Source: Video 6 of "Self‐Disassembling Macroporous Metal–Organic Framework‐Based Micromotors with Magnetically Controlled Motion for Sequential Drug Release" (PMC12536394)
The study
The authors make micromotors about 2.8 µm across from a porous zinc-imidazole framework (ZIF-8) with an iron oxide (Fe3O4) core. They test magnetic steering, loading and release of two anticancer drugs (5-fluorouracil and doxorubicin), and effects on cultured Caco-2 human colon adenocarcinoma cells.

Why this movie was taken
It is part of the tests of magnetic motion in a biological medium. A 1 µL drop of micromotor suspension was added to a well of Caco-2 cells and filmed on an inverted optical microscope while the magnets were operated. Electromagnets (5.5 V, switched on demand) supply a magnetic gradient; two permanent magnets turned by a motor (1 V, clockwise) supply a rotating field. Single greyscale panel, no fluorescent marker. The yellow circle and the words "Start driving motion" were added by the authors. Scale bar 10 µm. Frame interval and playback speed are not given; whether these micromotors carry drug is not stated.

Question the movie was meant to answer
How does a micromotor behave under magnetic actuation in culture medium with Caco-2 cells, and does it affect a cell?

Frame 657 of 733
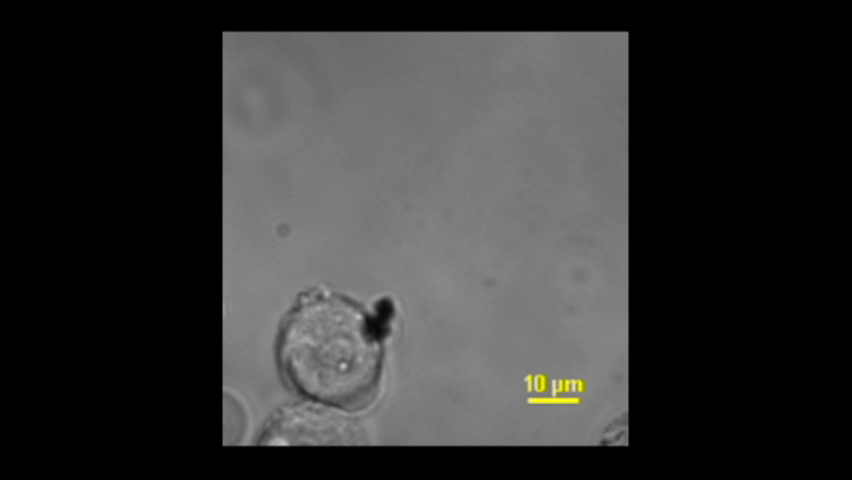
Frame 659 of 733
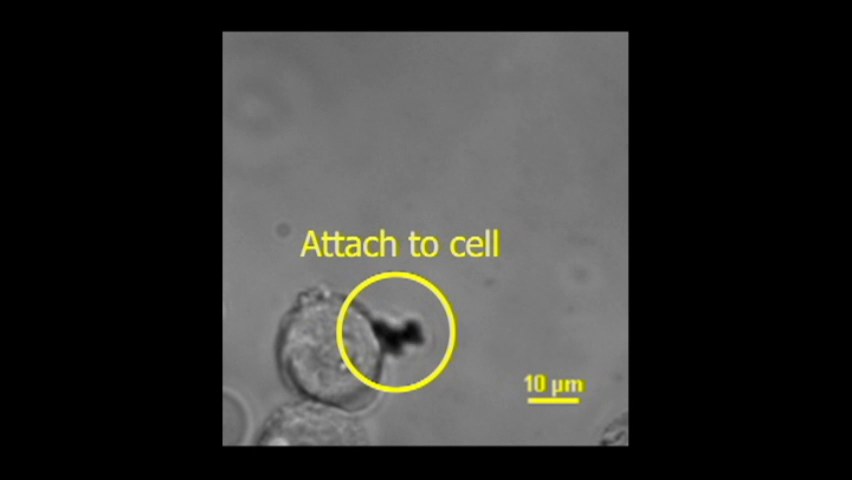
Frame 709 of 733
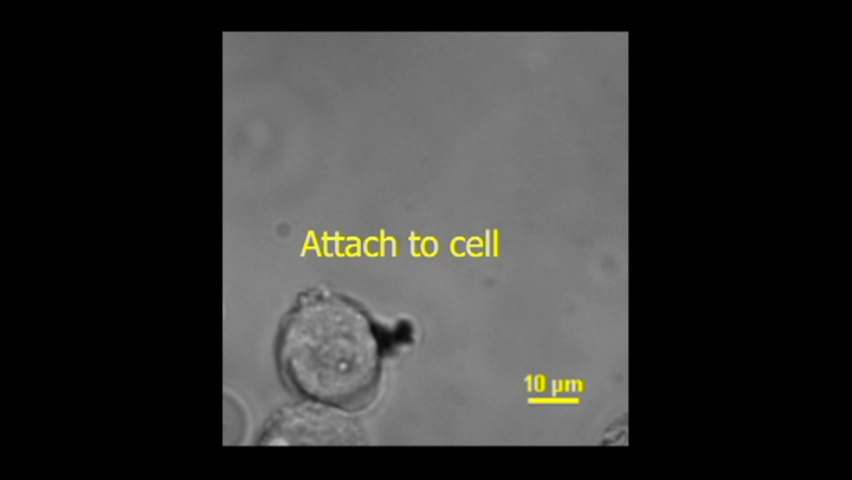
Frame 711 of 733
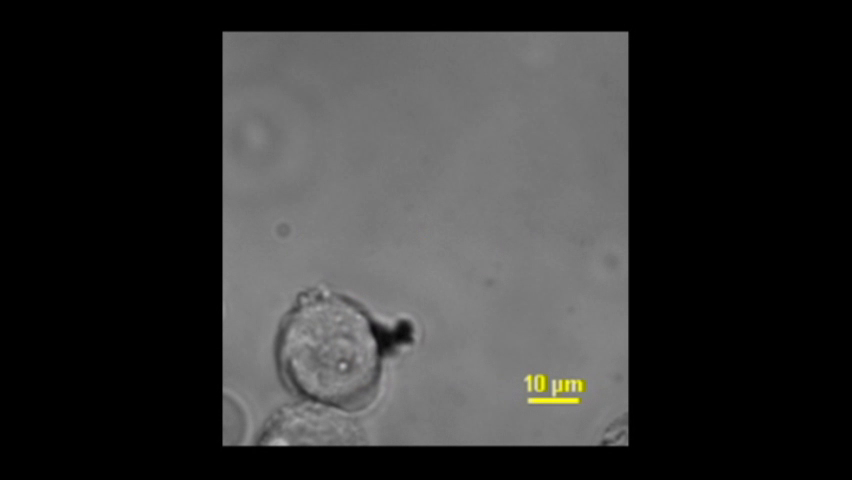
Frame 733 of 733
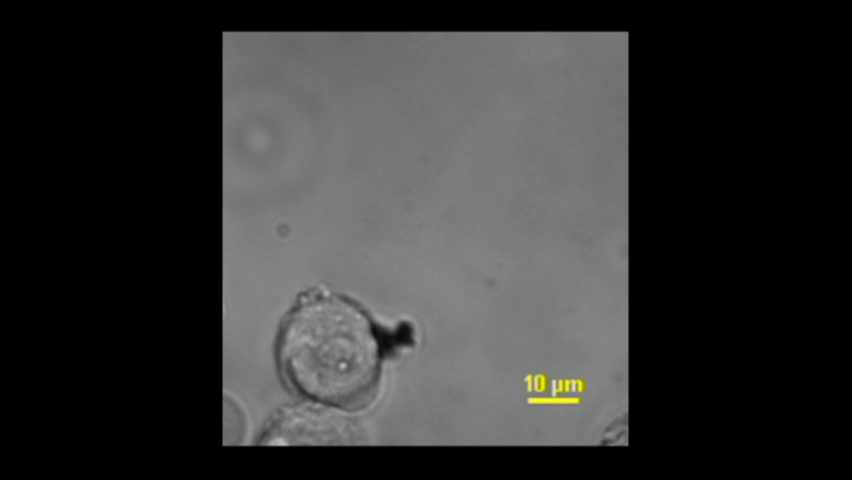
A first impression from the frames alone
Seated clump rocks the whole cell in time with the magnetic drive. Seen: after settling, the clump stops showing new faces. It wobbles by about 0.6 µm, roughly every 15 frames, and the cell's far flank and bleb cluster shift by about 0.1 µm with it. A distant cell and a fixed speck do not, and the cell showed no such movement while the clump spun a few µm away without touching. Known: magnetic twisting of beads bound to a cell surface is used to probe cell mechanics. Inference: torque on the Fe3O4 cores reaches the cell, so the motor acts as a mechanical actuator as well as a carrier. Adhesion at several points or friction under a pressing gradient could carry the force.

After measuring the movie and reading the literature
Attached magnetic clump rocks one cancer cell
After a magnetically driven particle clump stuck to one colon cancer cell, the whole cell tipped by tens of nanometres with each wobble of the clump; the authors already report that the clump "shakes" the cell, though they do not measure it.

The test that the causal claim needs, changing or stopping the magnets while the clump is seated, is not in the movie, so 'in time with the magnetic drive' is untested. What can be seen comes from one clump on one cell, one docking event and 34 sampled frames.

After docking the clump stops travelling but rocks in place, with an in-plane swing of about 8° and up to 0.8 µm peak-to-peak, keeping the same outline. The cell moves with it. With jitter shared by other cells removed, the bleb cluster follows with r=0.90 and 15% of the clump's amplitude, the far flank with r=0.89 and 9%; the distant cell, touching neighbour and optical speck show no significant coupling. The response is in phase within one sample. Over 39 tiles one translation plus rotation accounts for 92% of the response, largest at the top and fading towards the base: the cell tips nearly as a rigid body. Bleb motion relative to the neighbour is 13-20 nm SD in all eight pre-contact windows and 42 nm afterwards.

Some results go the other way. Coupling in y is weak or not significant for most of the cell. It is weaker in the first seated frames, and the authors' overlay circle disturbs registration near frames 657-665; the overlay-free last 12 samples still give r=0.84. The cell was not still before contact: every tracked cell, the distant one included, shares a jitter of about 20-50 nm, probably stage or motor vibration. The 'fixed speck' does not take part, so it was a poor control. The 15-frame rhythm is one of several peaks and may be aliased.

Video S1, the one other movie opened with a clump at a cell, repeats this only weakly: 3 of 6 tests on a ghost-like cell's far half are significant, its motion does not grow when the clump moves most, and the cell on the clump's other side also follows.

Coupling through the contact is the best explanation. Magnetic torque is the likely source by established physics; adhesion and pressing cannot be told apart.

The source paper already says that the micromotor 'attaches to it and shakes it' (Fig. 2D legend) and that the field still acts on it at the cell surface and might lyse the cell. Torque on surface-bound particles is an established way to load cells (PMC7557977; review). What is left is a measurement, on one cell, of an effect already reported: tens of nanometres and nearly rigid. It is a caution about inferring local membrane stress from shaking, not a new phenomenon.

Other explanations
(1) Stage or camera vibration: real, in all cells, but removing it leaves the coupling (bleb raw r=0.84, partial 0.90). As the whole explanation 3%.
(2) Halo, codec or overlay bias in registration: overlays do disturb the core near 657-665. Against: overlay-free 711-733 still gives r=0.84; far flank and bleb move together; scale bar SD 1-3 nm. 5%.
(3) Fluid flow without contact: no clear extra motion while the clump spun nearby in 525-643, though bleb residual was 17-20 nm there against 13-16 nm earlier. 3%.
(4) Friction or pressing under the gradient rather than adhesion: not separable here; about 35% as the mode of transfer.
(5) Active cell motion: in-phase following of an irregular trace makes this <1%.

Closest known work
Nearest: PMC12536394 (opened): same movie, states the shaking, no numbers. Left as new: only the measurement on one cell (amplitude, phase, near-rigid tipping, shared jitter).
PMC7557977 (opened): rotating permanent magnets twist 2.8 µm lectin-coated particles on cardiac cells; same principle; readouts in the passages read are gene and protein changes, not rigid rocking.
PMC9569787 (opened): review of magneto-mechanical actuation including rotating fields.
PMC2773925 (abstract only): magnetic twisting cytometry with an integrin-bound bead.
PMC6070495, PMC5484683 (abstracts only): rotating-field particles used to damage cancer cells.

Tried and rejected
First tracking run had a sign error and diverged; fixed and tested with a known shift. A later script failed numerically and was rerun. First Video S1 boxes were misplaced; discarded and redone. True drive frequency: rejected because of every-second-frame decoding and unknown frame interval. Speck as specimen control: rejected, it lacks the shared jitter. Static push on docking: no clear step in bleb or far flank beyond slow drift; the core step coincides with the overlay circle. Videos S4 and S5 could not be viewed because they had not been opened.

